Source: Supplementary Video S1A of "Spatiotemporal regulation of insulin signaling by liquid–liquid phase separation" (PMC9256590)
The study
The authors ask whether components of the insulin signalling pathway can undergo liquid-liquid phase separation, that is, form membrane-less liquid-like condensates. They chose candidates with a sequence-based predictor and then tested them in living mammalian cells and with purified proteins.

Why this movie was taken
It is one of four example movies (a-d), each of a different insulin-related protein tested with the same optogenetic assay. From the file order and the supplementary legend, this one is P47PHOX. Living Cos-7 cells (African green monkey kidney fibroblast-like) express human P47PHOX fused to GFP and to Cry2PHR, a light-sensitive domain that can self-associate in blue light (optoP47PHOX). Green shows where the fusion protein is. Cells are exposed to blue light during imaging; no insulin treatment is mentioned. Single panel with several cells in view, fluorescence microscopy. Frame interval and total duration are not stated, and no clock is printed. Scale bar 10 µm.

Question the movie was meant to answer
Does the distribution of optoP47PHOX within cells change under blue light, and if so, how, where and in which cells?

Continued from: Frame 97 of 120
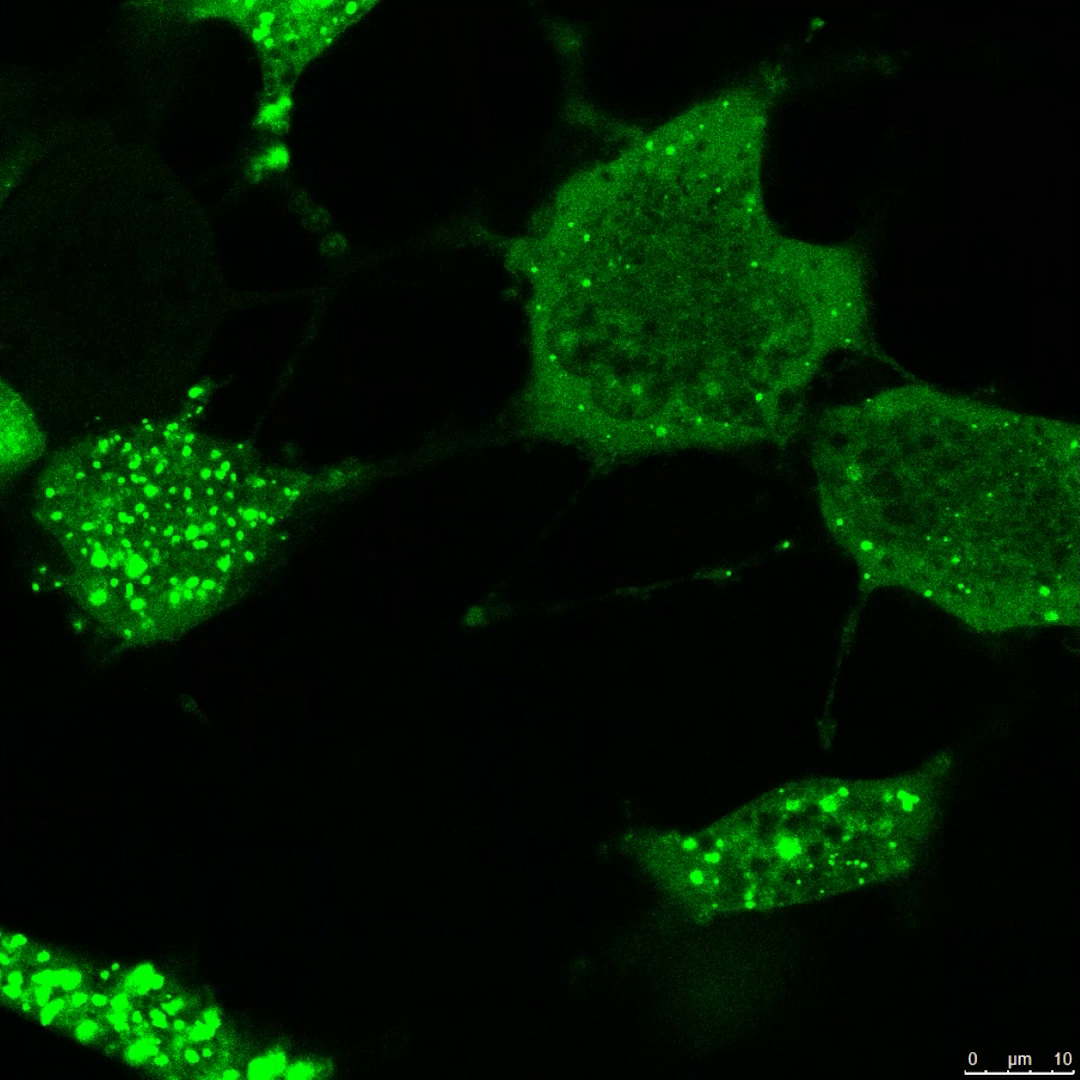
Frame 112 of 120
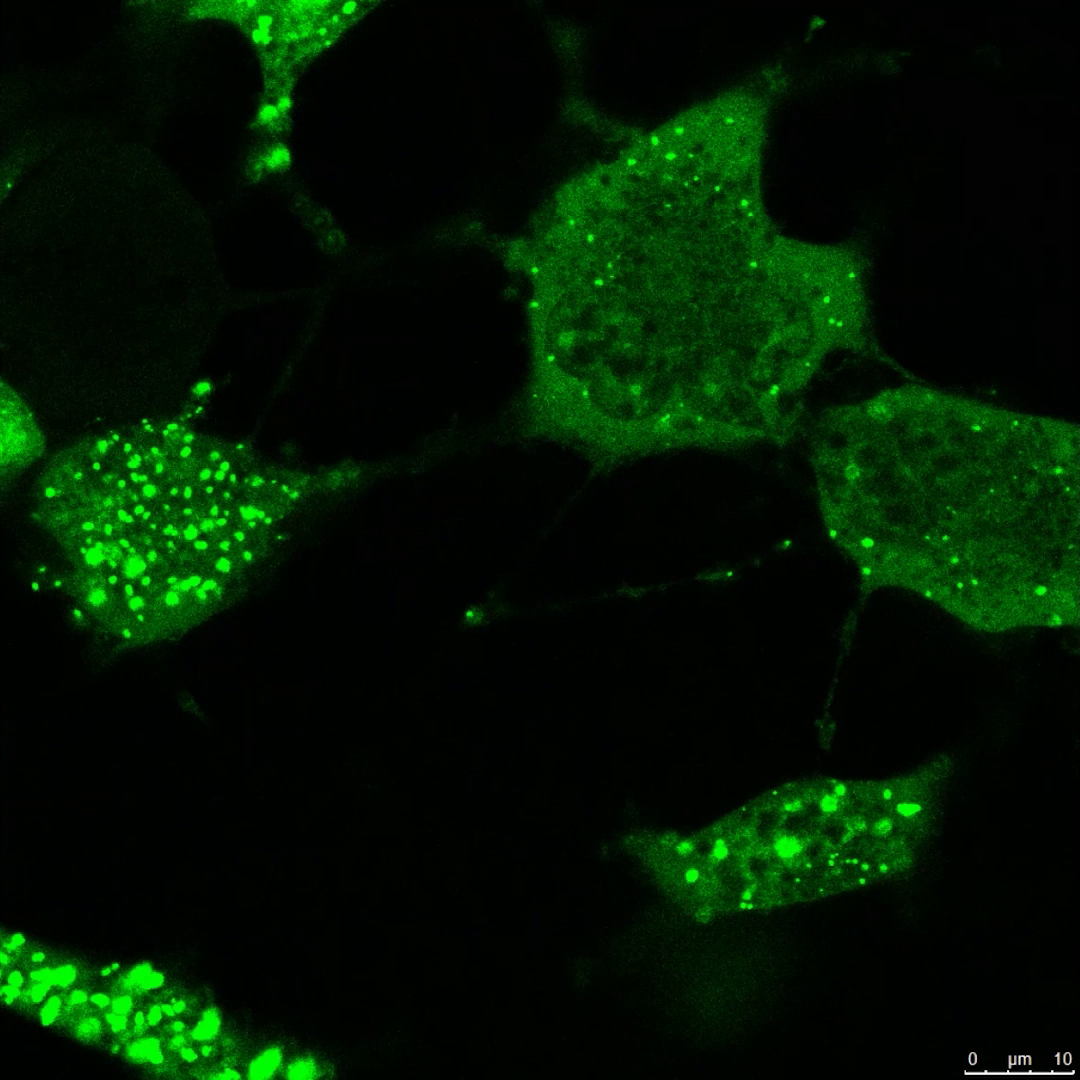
OptoP47PHOX foci gain modestly in the upper dispersed cell, where more small spots are distinct near the edges and hold a larger share of the protein. The right-hand cell stays about level, and its vesicle-like ring persists. Both remain mostly soluble, so assembly is slow and limited rather than halted. The diffuse pool is about a tenth dimmer than at the start; much of that is probably photobleaching, since a faint cell without puncta dims by a similar amount.

In the smaller lower cell, the right-end cluster keeps its lobes for most of the interval, then becomes a smoother, elongated body between one image and the next, while the detached bead stays apart. Loss of the lobes could be partial coalescence, but a turn or tilt of the cluster would look the same, and the body has still not become round. A patch just below the cluster sharpens at the same time, so the fading seen there earlier more likely reflected movement out of focus than dissolution.

At that cell's left end, a close pair of puncta becomes one oval body, and by the end of the interval a small extra lobe sits on it. The pair may have fused and then met a third punctum, though overlap in depth would also explain both steps. The largest body holds its place.

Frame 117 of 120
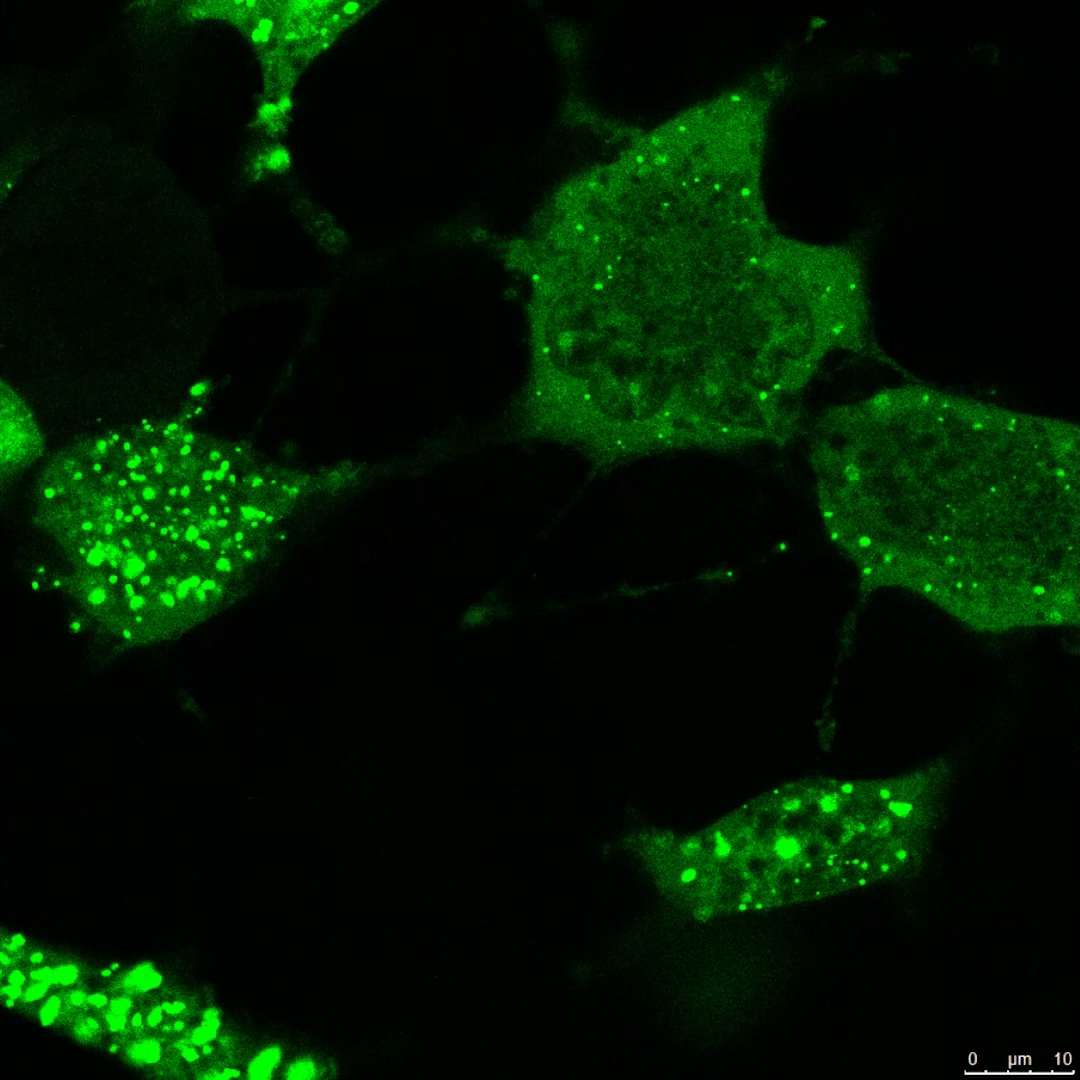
OptoP47PHOX assemblies shuffle once more, in what is a single new image, so only before and after can be compared. In the smaller lower cell, the smooth, elongated body at the right end becomes wedge-shaped rather than rounding into a drop, and its neighbouring punctum stays separate. The smoothness noted before was therefore probably a change of orientation or packing, not completed coalescence. At that cell's left end, the lobe on the compact body lengthens and the whole becomes more drawn out, so this contact has not relaxed into a drop either. A punctum also becomes distinct near the right margin where signal was faint, by entering focus or by moving in.

In the right-hand dispersed cell, one focus at the left margin becomes two, with another small speck nearby. Nucleation, splitting or movement into focus are all possible, and foci in this cell now hold their largest share of the protein so far. The upper cell does not gain further. The soluble pool remains large in both dispersed cells, and the crowded cells largely keep their puncta, so light has added foci here without bulk conversion to condensates.

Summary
P47PHOX, an NADPH oxidase organiser, is fused here to Cry2PHR, which self-associates in blue light and so raises its valency. At frame 1, several Cos-7 cells already held many optoP47PHOX puncta, while two large cells held it mostly dispersed. In those two, foci increase slowly and unevenly through the whole movie: distinct foci rise about twofold (27 to 54 in the upper cell, 21 to 41 in the right-hand cell), and the share of signal they hold rises from about 1.0 to 2.6% and 1.4 to 4.2%. Most protein stays soluble, so assembly probably starts at many sites with limited growth. The diffuse signal falls by about a tenth, more than the foci take up, and much of that is probably photobleaching.

The punctate cells mainly reorganise. In the smaller lower cell, two puncta at the left end touch at frame 49, round into one body by frame 55 and stay single, while a cluster at the right end keeps changing shape without becoming one round drop. Transport and focal drift probably contribute throughout. The movie holds 20 distinct images, each for six frames; real times are unknown.

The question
Largely answered for distribution. It does change during imaging: in the two initially dispersed cells, cytoplasmic foci increase steadily in number and brightness, in the interior and along the margins, while a large soluble pool remains. The other cells start punctate, and their assemblies move, cluster and occasionally merge without a clear net increase. The response is therefore uneven between cells and modest where it is clearest. The companion movies of other proteins in the same assay also begin with puncta in some cells, and in the optoACLY movie foci likewise build up in dispersed cells, so slow assembly is not peculiar to P47PHOX. The movie cannot prove that blue light is the cause, because it has no dark period, Cry2-only control or light-off phase. Nor does it establish liquid behaviour: two mergers look liquid-like, other contacts do not relax, and no recovery after bleaching is shown.

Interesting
First, abundance alone may not set assembly. The smaller lower cell has about the same diffuse signal as the two dispersed cells yet holds many large puncta, while a cell cut off at the left edge has a diffuse pool about twice as bright and shows only faint lumps. In other cells Cry2 clustering depends on concentration and on the fused protein (PMC5482817); phosphorylation, binding partners or earlier light exposure could add to this. Confidence is moderate for the smaller cell, low for the cut-off one. Measure dilute signal and puncta across many whole cells, with phosphorylation-site mutants.

Second, contacts have two outcomes in one cell: the left-end pair rounds up with its signal conserved, while the right-end cluster stays lobed and sheds a bead by frame 97. The bodies may differ in fluidity, or some may be tethered to membranes. Confidence is moderate for the difference, low for mechanism. Fast three-dimensional tracking and photobleaching recovery of both kinds would separate these.

Third, a ring in the right-hand dispersed cell, about 1.5 µm across and lasting to the end, suggests that some P47PHOX coats a vesicle. Its PX domain can bind the endosomal lipid PtdIns3P as well as PtdIns(3,4)P2 (PMC6449406). Confidence is moderate for a vesicle, low for PX binding. Test with endosome markers, a lipid-binding mutant and PI3-kinase inhibition, checking whether foci also touch membranes.

